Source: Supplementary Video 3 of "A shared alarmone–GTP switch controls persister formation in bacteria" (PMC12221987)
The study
The authors use antibiotic time-kill assays, flow cytometry and single-cell time-lapse microscopy in Bacillus subtilis to study how the alarmone (p)ppGpp and the nucleotide GTP relate to survival of antibiotics.

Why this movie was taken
To follow single cells of a mutant growing on an agarose pad made with growth medium; no antibiotic is described for this experiment. The label "P0gmk" matches the (p)ppGpp0 gmkQ110R strain: it lacks all three (p)ppGpp synthetases and carries a guanylate kinase mutation that lowers GTP, selected as a suppressor of (p)ppGpp0. Grey is phase contrast. Green is taken to be the PlowGTP fluorescent reporter (a CodY-repressed promoter), designed to be brighter when cellular GTP is low; the frames do not label the colour. Single panel, 37 °C, one frame every 15 min, printed clock 00:00:00 to 06:15:02 (h:min:s). Scale bar 10 µm.

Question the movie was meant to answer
In cells without (p)ppGpp, how do elongation, division and reporter fluorescence change over time in individual cells, and do cells differ from one another?

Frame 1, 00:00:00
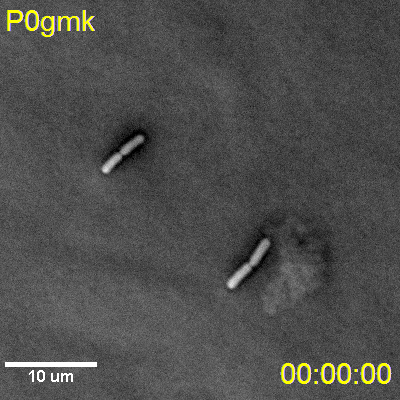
These are *Bacillus subtilis* cells that cannot make (p)ppGpp, the alarmone that normally restrains GTP synthesis, partly by inhibiting guanylate kinase (Gmk), which converts GMP to GDP on the way to GTP. In other work, (p)ppGpp0 cells build up excess GTP, which becomes toxic under nutrient stress and leaves them needing amino acids they cannot make enough of. The gmkQ110R suppressor weakens that step, so GTP is lowered by mutation rather than by regulation. CodY reads the pool: bound to GTP and branched-chain amino acids, it represses its promoters, so falling GTP should release PlowGTP and make a cell glow. The movie asks whether sister lineages with this fixed enzyme defect still drift apart in GTP state and growth.

At the start, two founder pairs lie well separated on the pad. Each pair is two rods of roughly 2.5 to 3.5 µm joined end to end at a clear constriction, so division is finishing or the sisters have septated but not yet separated, as is common in this species. All four look intact. No reporter signal stands out above the phase image, which suggests CodY repression is holding, although weak expression could fall below the display range. One frame cannot show whether they are growing.

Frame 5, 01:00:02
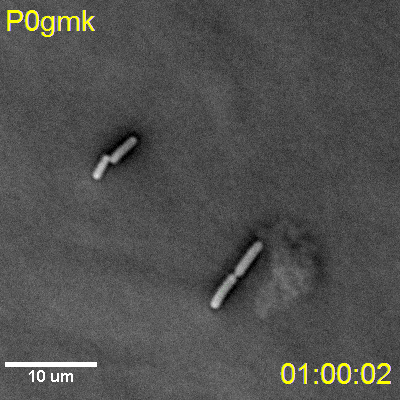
The founders leave a short lag and begin to elongate, but not equally. The pair nearer the middle of the field changes little in the first 15 minutes, then lengthens faster toward the end of the hour, from about 7 to 9 µm, with both sisters contributing. This fits cells readjusting to the pad before wall synthesis along their sides speeds up. The other pair gains less: one sister grows from roughly 3 to 4 µm while its partner barely lengthens. So growth already varies, even between sisters with the same *gmk* mutation.

No cell has visibly formed a new septum. In the slower pair, the sisters bend at their junction and their facing poles slip sideways, suggesting that autolysins are loosening the shared wall as growth pushes them apart.

One faster-growing cell shows faint PlowGTP flecks in the last two frames. They sit at the detection limit, so I would not yet infer a fall in GTP.

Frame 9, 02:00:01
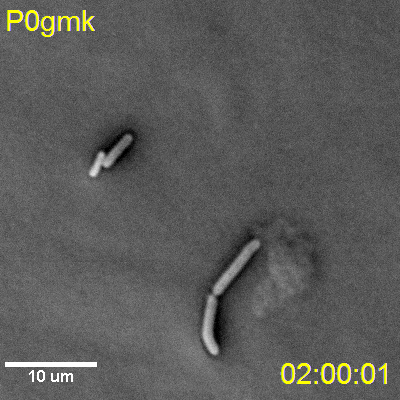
The two founder lineages now diverge sharply. In the pair nearer the middle, both sisters elongate and speed up, together going from about 9 to 14.5 µm, with more gained in the second half hour than the first. This outpaces simple exponential growth, so they are probably still emerging from lag as ribosome and wall synthesis build up. Neither cell constricts at its middle, though a septum could already be there, since *B. subtilis* septa are hard to see in phase. The sisters hinge at their junction and one cell curves, probably because growth pushes against drag from the pad.

In the other pair, the larger sister lengthens by only about a fifth, from 3.7 to 4.5 µm, sliding past its partner, which stays near 2.8 µm.

The faint PlowGTP flecks thin out but persist through 01:30, still only in that one faster-growing sister, and are gone from 01:45. Because the rest of the field stays blank, they probably reflect slight reporter expression rather than random noise. Their loss as the cell elongates fits dilution by growth with little new synthesis. The slow pair shows no signal, but a cell with little protein synthesis might be unable to make the reporter.

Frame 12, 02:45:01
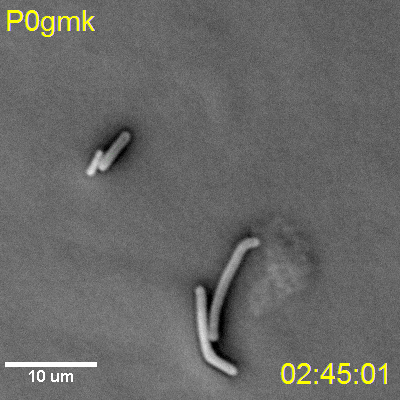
The faster lineage is now in vigorous growth, and its sisters have come apart. Together they lengthen from about 14.5 to 24 µm in 45 minutes, doubling roughly every hour, faster than in the previous interval. They stay hinged through 02:15, then their facing poles slip past each other by 02:30 and the cells slide side by side, overlapping by about 5 µm at 02:45. Autolysins have probably cut the last shared wall, letting growth pressure shear the joint.

Each sister now exceeds 11 µm without a visible constriction, so either septation lags behind elongation or unseparated septa are hidden in phase. The upper cell's far pole stays put while its body bends, probably because that end is held by the pad.

In the slow pair, the larger sister gains only about half a micrometre, reaching 5 µm, and the smaller almost none, yet neither lyses.

That larger sister shows a first trace of PlowGTP at 02:45, a few weak specks along its body, while its small sister and both fast cells stay dark. CodY repression may be easing there, but one trace at the detection limit cannot establish it. The cell was already growing far more slowly than the middle pair before the trace appeared, and it has not yet stopped.

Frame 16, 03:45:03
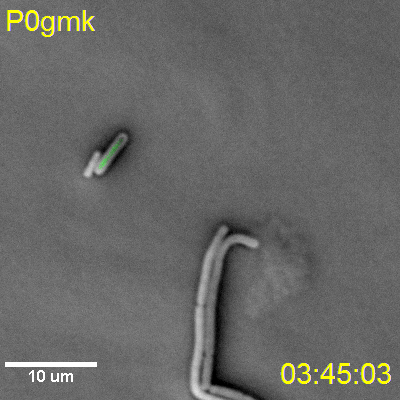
The larger cell of the slow pair now clearly makes PlowGTP: the trace at 02:45 becomes a definite signal along the cell by 03:00, and by 03:45 it covers nearly twice the area and is brighter. So the cell still makes protein, and CodY repression has probably eased as GTP fell, or as branched-chain amino acids ran low. Slow growth came before the signal, so low GTP need not be its cause. Yet the cell still creeps from about 5.0 to 5.3 µm, more slowly than before, so reporter rises as growth fades rather than after it has stopped. Slow growth also limits reporter dilution, which would exaggerate a modest rise in expression. Its smaller sister stays arrested and dark, so its GTP state remains unreadable.

The fast lineage stays dark and keeps growing strongly until its ends leave the field; rapid dilution could hide weak expression. Its long rods slide alongside each other. The inner rod breaks into segments at a bend by 03:30, and narrow notches mark both rods by 03:45, suggesting that autolysins are splitting septa. Septation was therefore continuing, and some long "cells" were probably chains.

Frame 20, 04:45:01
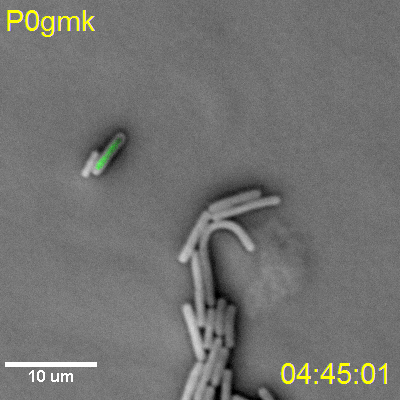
The fast lineage shifts from chains to separated cells. Its outer chain kinks at notches by 04:15. By 04:30 the end cell has come loose and stays almost in place while the cell behind it is pushed forward alongside; by 04:45 this follower has itself parted at its bend. On the inner flank, short rods slide up from below, and more joints have parted, leaving a bundle of rods mostly 4 to 8 µm long. Autolysins are probably cutting septa built earlier, and growth pressure buckles the weakened joints and slides the cells past one another. The inner strand's free end hardly advances while its arch tightens, as if growth is pushing against a held tip. PlowGTP stays undetectable in every visible cell of this lineage.

In the slow pair, the larger cell gains no more than 0.1 µm and settles near 5.4 µm. Its PlowGTP dips at 04:00, brightens clearly at 04:15 and again at 04:30, then slips a little at 04:45; such steps up and down are probably partly changes in imaging. The net rise, with almost no growth to dilute it, means the cell is probably still making reporter, so it is arrested but metabolically active. Steady promoter output could accumulate this way, so GTP need not be falling further. The smaller sister stays dark, intact and near 2.9 µm.

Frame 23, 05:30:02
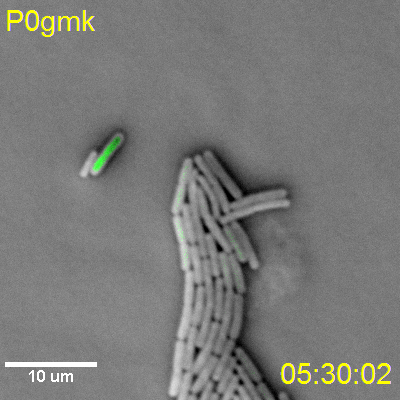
The fast lineage now shows its own cell-to-cell differences: faint PlowGTP appears by 05:15 in a few cells and persists to 05:30, mainly two neighbours on the outer flank, with weaker traces in cells on the opposite side. CodY repression has probably eased slightly there, through lower GTP or branched-chain amino acids. Most neighbours stay dark, and lit cells are not concentrated in the crowded middle, which argues against simple depletion by crowding. Because these cells share a growing, dividing lineage, weak reporter output does not require arrest.

Growth continues strongly. The outermost strand roughly doubles in length and kinks apart into separate rods, and the arched strand buckles and straightens into jointed segments. Cells slide up from below into a packed sheet of parallel files with visible end-to-end junctions, so autolytic separation keeps pace with division.

The arrested cell stays near 5.3 µm but brightens further, still far above the fast lineage, as undiluted reporter accumulates. Its small sister stays dark and intact.

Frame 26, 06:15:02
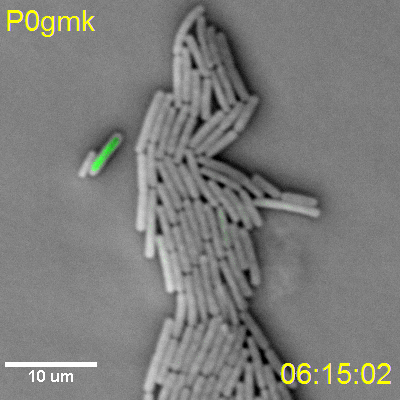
The fast lineage keeps growing and dividing, driving its tip about 16 µm forward in 45 minutes. Parallel files remain fairly straight until 06:00, then fold into sharp zigzags by 06:15, with neighbouring files bending together. Growth within the packed sheet probably builds compression faster than cells can slide, and partly cleaved end-to-end joints act as hinges. The two side-arm rods notch midway by 05:45, so division continues there too.

PlowGTP in this lineage almost vanishes at 05:45, but the arrested cell dims in the same frame, so the dip is probably an imaging fluctuation that pushes weak cells below detection. At 06:00 signal is back on the same outer flank and opposite side, and in a side-arm rod; it is weaker but still present at 06:15. A few growing cells therefore probably do express the reporter at a low level, far below the arrested cell.

The arrested cell recovers by 06:00 to slightly above its 05:30 brightness, then holds roughly level. Only a small part of it saturates the display, so reporter output may have slowed or reached balance with loss. Its sister stays dark and small. Fast-lineage cells now grow within about 2–3 µm of this pair, so local nutrient exhaustion is an unlikely cause of the arrest; a cell-intrinsic state or damage is more plausible.

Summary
These *B. subtilis* cells cannot make (p)ppGpp, so nothing they sense can use it to lower GTP; presumably the *gmk* mutation limits GTP synthesis instead. PlowGTP reports this indirectly, through loss of CodY repression. From two dark sister pairs at 00:00, the lineages diverged within two hours. The middle pair left lag, reached about 14.5 µm combined by 02:00 and then doubled about hourly; one of its sisters carried faint reporter flecks from 00:45 to 01:30 that faded as it grew. Its sisters separated at 02:30. Its long rods showed notches at 03:45 and had come apart into shorter cells by 04:45, probably as autolysins cut earlier septa. By 06:15 it had become a packed, buckled sheet, mostly dark with weak reporter in a few cells. In the other pair, the larger sister crept from about 3 to 5.3 µm by 03:45 without visibly dividing, then stopped. It showed a trace of PlowGTP at 02:45, was clearly lit from 03:00, brightened through 05:30, then levelled off. The smaller stayed under about 3 µm, dark and intact. No lysis was seen among visible cells.

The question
The movie answers it partly. Cells do differ without (p)ppGpp: 02:00 shows unequal elongation, 03:45 shows reporter in one slow cell while growing cells are dark, and 06:15 shows that cell bright beside a dividing sheet. Division followed growth; neither slow sister visibly divided. Reporter and growth are not tightly linked, because the second arrested sister stayed dark and a few growing cells probably carried weak signal; its near-loss at 05:45 was shared with the arrested cell, so it was probably an imaging dip. The movie cannot show that low GTP caused arrest: growth was already slow before signal appeared, slow cells dilute reporter little, and CodY also senses branched-chain amino acids (PMC5314169). In the study's wild-type movie, also without antibiotic, one small cell goes from a trace to near-full brightness between 02:00 and 02:45 while its neighbours grow dark. The mutant cell here takes over two hours, though display settings may differ. Two founder pairs and no antibiotic mean the movie gives neither frequencies nor survival.

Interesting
First, two slow sisters ended in different states, one making reporter and one dark. They may have inherited unequal damage or resources, or the small one may be dead. The difference is clear, its cause unknown. Membrane-potential and permeability dyes, plus an inducible second reporter, would separate dead, dormant and repressed cells.

Second, in the lit cell the order was slow growth, then reporter, then full arrest: it was already slow, lit up at 02:45–03:00, and stopped elongating about an hour later. Low GTP may thus help complete an arrest it did not start, or steady leaky expression may simply accumulate as dilution fades. The order is fairly secure for this one cell, within detection limits. A constitutive control reporter, a CodY-blind promoter and a direct GTP sensor, followed over many lineages, would distinguish these.

Third, the fast lineage went from long, apparently unseparated rods to short cells between 03:30 and 04:45. This might reflect a switch from chaining to SigD-driven autolysin expression, or merely mechanical breakage at weakened joints. The change is clear; the switch is a guess. A membrane stain with *hag* or *lytF* reporters, and a *sigD* mutant, would test it.

